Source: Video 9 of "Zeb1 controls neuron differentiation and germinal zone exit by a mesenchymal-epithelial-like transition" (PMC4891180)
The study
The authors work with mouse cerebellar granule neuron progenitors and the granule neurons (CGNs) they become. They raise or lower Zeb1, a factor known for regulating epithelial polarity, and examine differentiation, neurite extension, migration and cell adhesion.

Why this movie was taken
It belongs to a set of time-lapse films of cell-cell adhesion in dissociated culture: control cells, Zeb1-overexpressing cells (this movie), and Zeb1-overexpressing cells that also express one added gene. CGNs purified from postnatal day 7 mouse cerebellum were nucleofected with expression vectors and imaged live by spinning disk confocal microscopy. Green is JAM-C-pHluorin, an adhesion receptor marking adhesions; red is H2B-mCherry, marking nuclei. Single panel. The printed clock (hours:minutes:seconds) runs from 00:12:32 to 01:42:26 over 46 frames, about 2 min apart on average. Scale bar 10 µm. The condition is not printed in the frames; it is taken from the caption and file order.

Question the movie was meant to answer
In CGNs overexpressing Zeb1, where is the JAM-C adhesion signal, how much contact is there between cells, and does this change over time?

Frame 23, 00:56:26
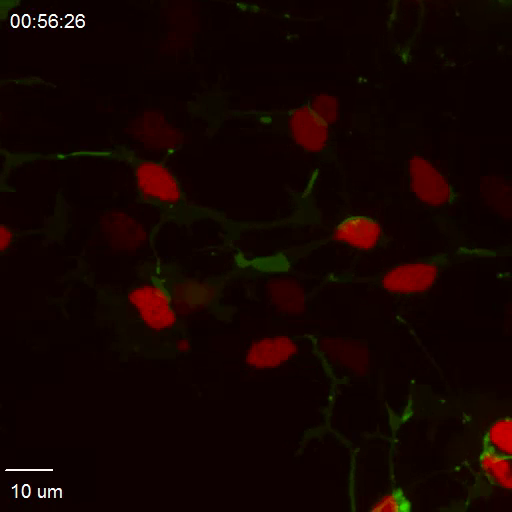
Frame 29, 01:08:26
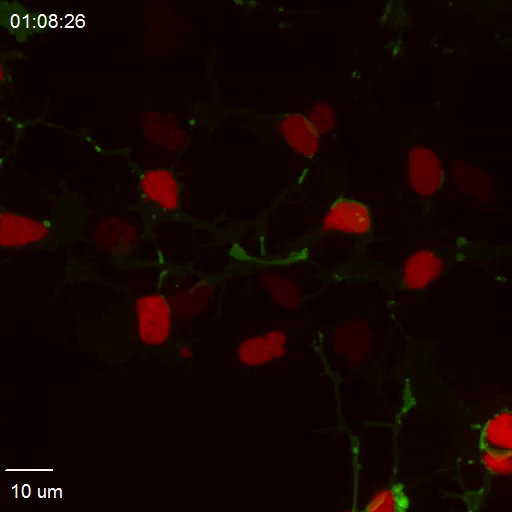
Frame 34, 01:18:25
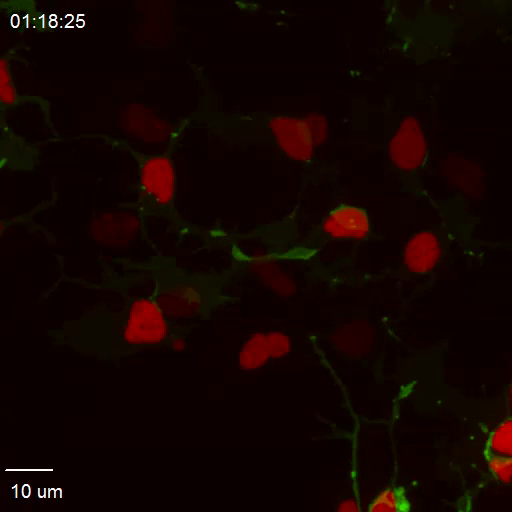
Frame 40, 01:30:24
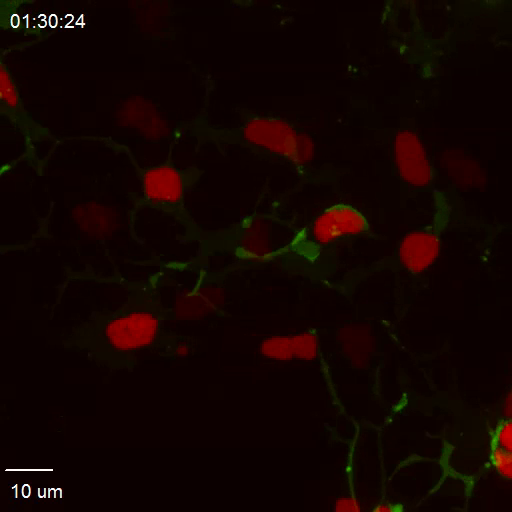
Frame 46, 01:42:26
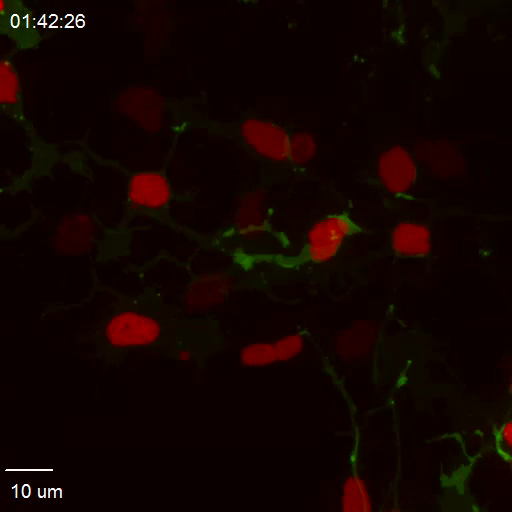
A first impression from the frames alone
One dim nucleus crosses the JAM-C band site in a sustained run while the band opens around it. The frames show this nucleus elongate toward the band (01:12-01:18), overlap it as it thins and parts (01:18-01:24), and then pass above it (01:28-01:42). It covers roughly 18 µm in about 34 min by eye, in one direction, whereas most other tracked nuclei shift a few micrometres or reverse. A JAM-C strand lies under or behind it afterwards. The notes describe the band's break-up and short steps of this nucleus separately. Read together, the passing soma may have opened the contact, or the contact's opening may have released the soma. Established work on granule neurons describes somata passing JAM-C junctions in the leading process; whether this is such an event is inference. The nucleus is dim, so it may lie at another depth.

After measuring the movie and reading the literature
Nucleus crosses adhesion strand that fades, then returns
In one film of Zeb1-overexpressing mouse cerebellar neurons, one dim nucleus stretched and moved about 18 µm across a strand of adhesion protein that had already thinned, was almost lost where the nucleus lay for four frames (about 8 minutes) and returned behind it, but the flat film cannot show whether the two touched.

A granule neuron moving in culture must deal with the contacts in its way. Whether the cell here touched the strand it crossed cannot be tested: the film is flat, and neither membrane nor centrosome is labelled. A shift test of gap timing against nuclear presence was not significant (p=0.11).

What is seen is clear. One dim nucleus lingers below a central JAM-C band, then moves 17.7 µm net in about 34 min from frame 29, nearly straight, after 5.9 µm net in the preceding frames. Three other nuclei tracked end 4.9-9.6 µm from their start. The nucleus lengthens to an aspect ratio of 2.1-2.6 in frames 31-38, and its rear clears the band line in one 3.9 µm step between frames 38 and 39.

The band changes in order. It dims by about a third at frame 27, when the nuclear tip is still 2.6 µm away. Overlap begins at frame 32. In frames 36-39 a stretch of 5.5-7.7 µm falls below a fixed threshold, and at frame 40 the strand is back at the rear of the nucleus. A faint line survives in luma, so this is near-loss, not a proven break. The return was not in the first reader's account.

A second nucleus overlaps the same band earlier. The band has a gap of 2.3-4.3 µm there in frames 12-13, is continuous in frame 14, and the nucleus is below it in frame 15. That makes 2 of 2 crossings noticed, but at one band in one film.

Other films do not repeat it. Of two crossings examined, the control strand in Video 8 stays continuous, and in Video 12 a strand thins during passage but also later without a nucleus. Videos 10 and 11 gave no clear case by eye. No effect of Zeb1 can be claimed.

The likeliest account, only about even odds, is a soma in contact with a thin, changeable adhesion strand. Overlap at different depths with coincidental remodelling is nearly as likely. Which came first is undecided: near-loss follows overlap by about 8 min, thinning precedes it by about 10.

The source paper reports only sparse contacts for this film, and the four figures opened do not show the event. The same laboratory had reported somata sliding past JAM-C adhesions; the local loss and return is what may be added. Z-resolved imaging with membrane and centrosome labels would test it.

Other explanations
1) Overlap at different depths with independent band remodelling, about 0.4. For: dim nucleus; strands run over nuclei here and in Video 8 without loss; the band splits into a Y in frames 36-38 and another strand appears in frames 45-46; the Video 12 strand also thins in frames 35-36 with no nucleus over it; shift test p=0.11. Against: both later gaps lie at a nucleus. 2) Display or compression where red hides green, about 0.1 as the whole cause. For: hard-edged dark areas in bright nuclei. Against: green is visible over dim nuclei in frames 5-10 and 32-34 and in Video 8 (median 58-85); luma shows the same gap. It may deepen the dip in frames 32-34. Those Video 8 values come from an automatic overlap mask and are not brightness-matched to this nucleus. 3) The strand belongs to the migrating cell, whose soma passes its own adhesion as published; a sub-case of the best explanation, neither confirmed nor excluded.

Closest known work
Nearest: PMC4289176 (Trivedi et al. 2014, same laboratory; opened, passages read). Migrating granule neurons slide their soma past JAM-C-pHluorin adhesions, which coalesce in the trailing process before disassembly. Same: cell type, probe, soma passing JAM-C signal that ends up behind it. Left as possibly new: local near-loss and return of an elongate strand at the nucleus, in Zeb1-overexpressing cells. PMC12350915 (JAM-C review; passages read): JAM-C in granule neuron migration, nothing on gaps in the passages returned. PMC9376816 (abstract only): nuclei deform around slender fabricated obstacles. PMC12053001 (abstract only): endothelial gaps and resealing during leukocyte passage, another cell system.

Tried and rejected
Went against the reading: circular-shift test p=0.11 by both green and luma. Its gap frames include 1-5, where the empty stretch is at the left edge of the box and may only mean the band did not reach there, and its nuclear-presence mask counts frames 24-31 when the nucleus was in the box but not over the band. The earlier Fisher value (p=0.011) is withdrawn: gap frames were chosen by eye and frames are not independent. Frame 11 is no longer counted as a gap for the second nucleus (0.4-0.6 µm). Video 8's strand is continuous over a nucleus, though it is a thick, unmatched process. Video 12's strand is thin beside as well as over the nucleus, and thins again in frames 35-36 without one. Band thinning precedes overlap. Rejected: field drift, repeated frames, red hiding green as full cause. The automatic ridge path was unreliable for frames 1-15.

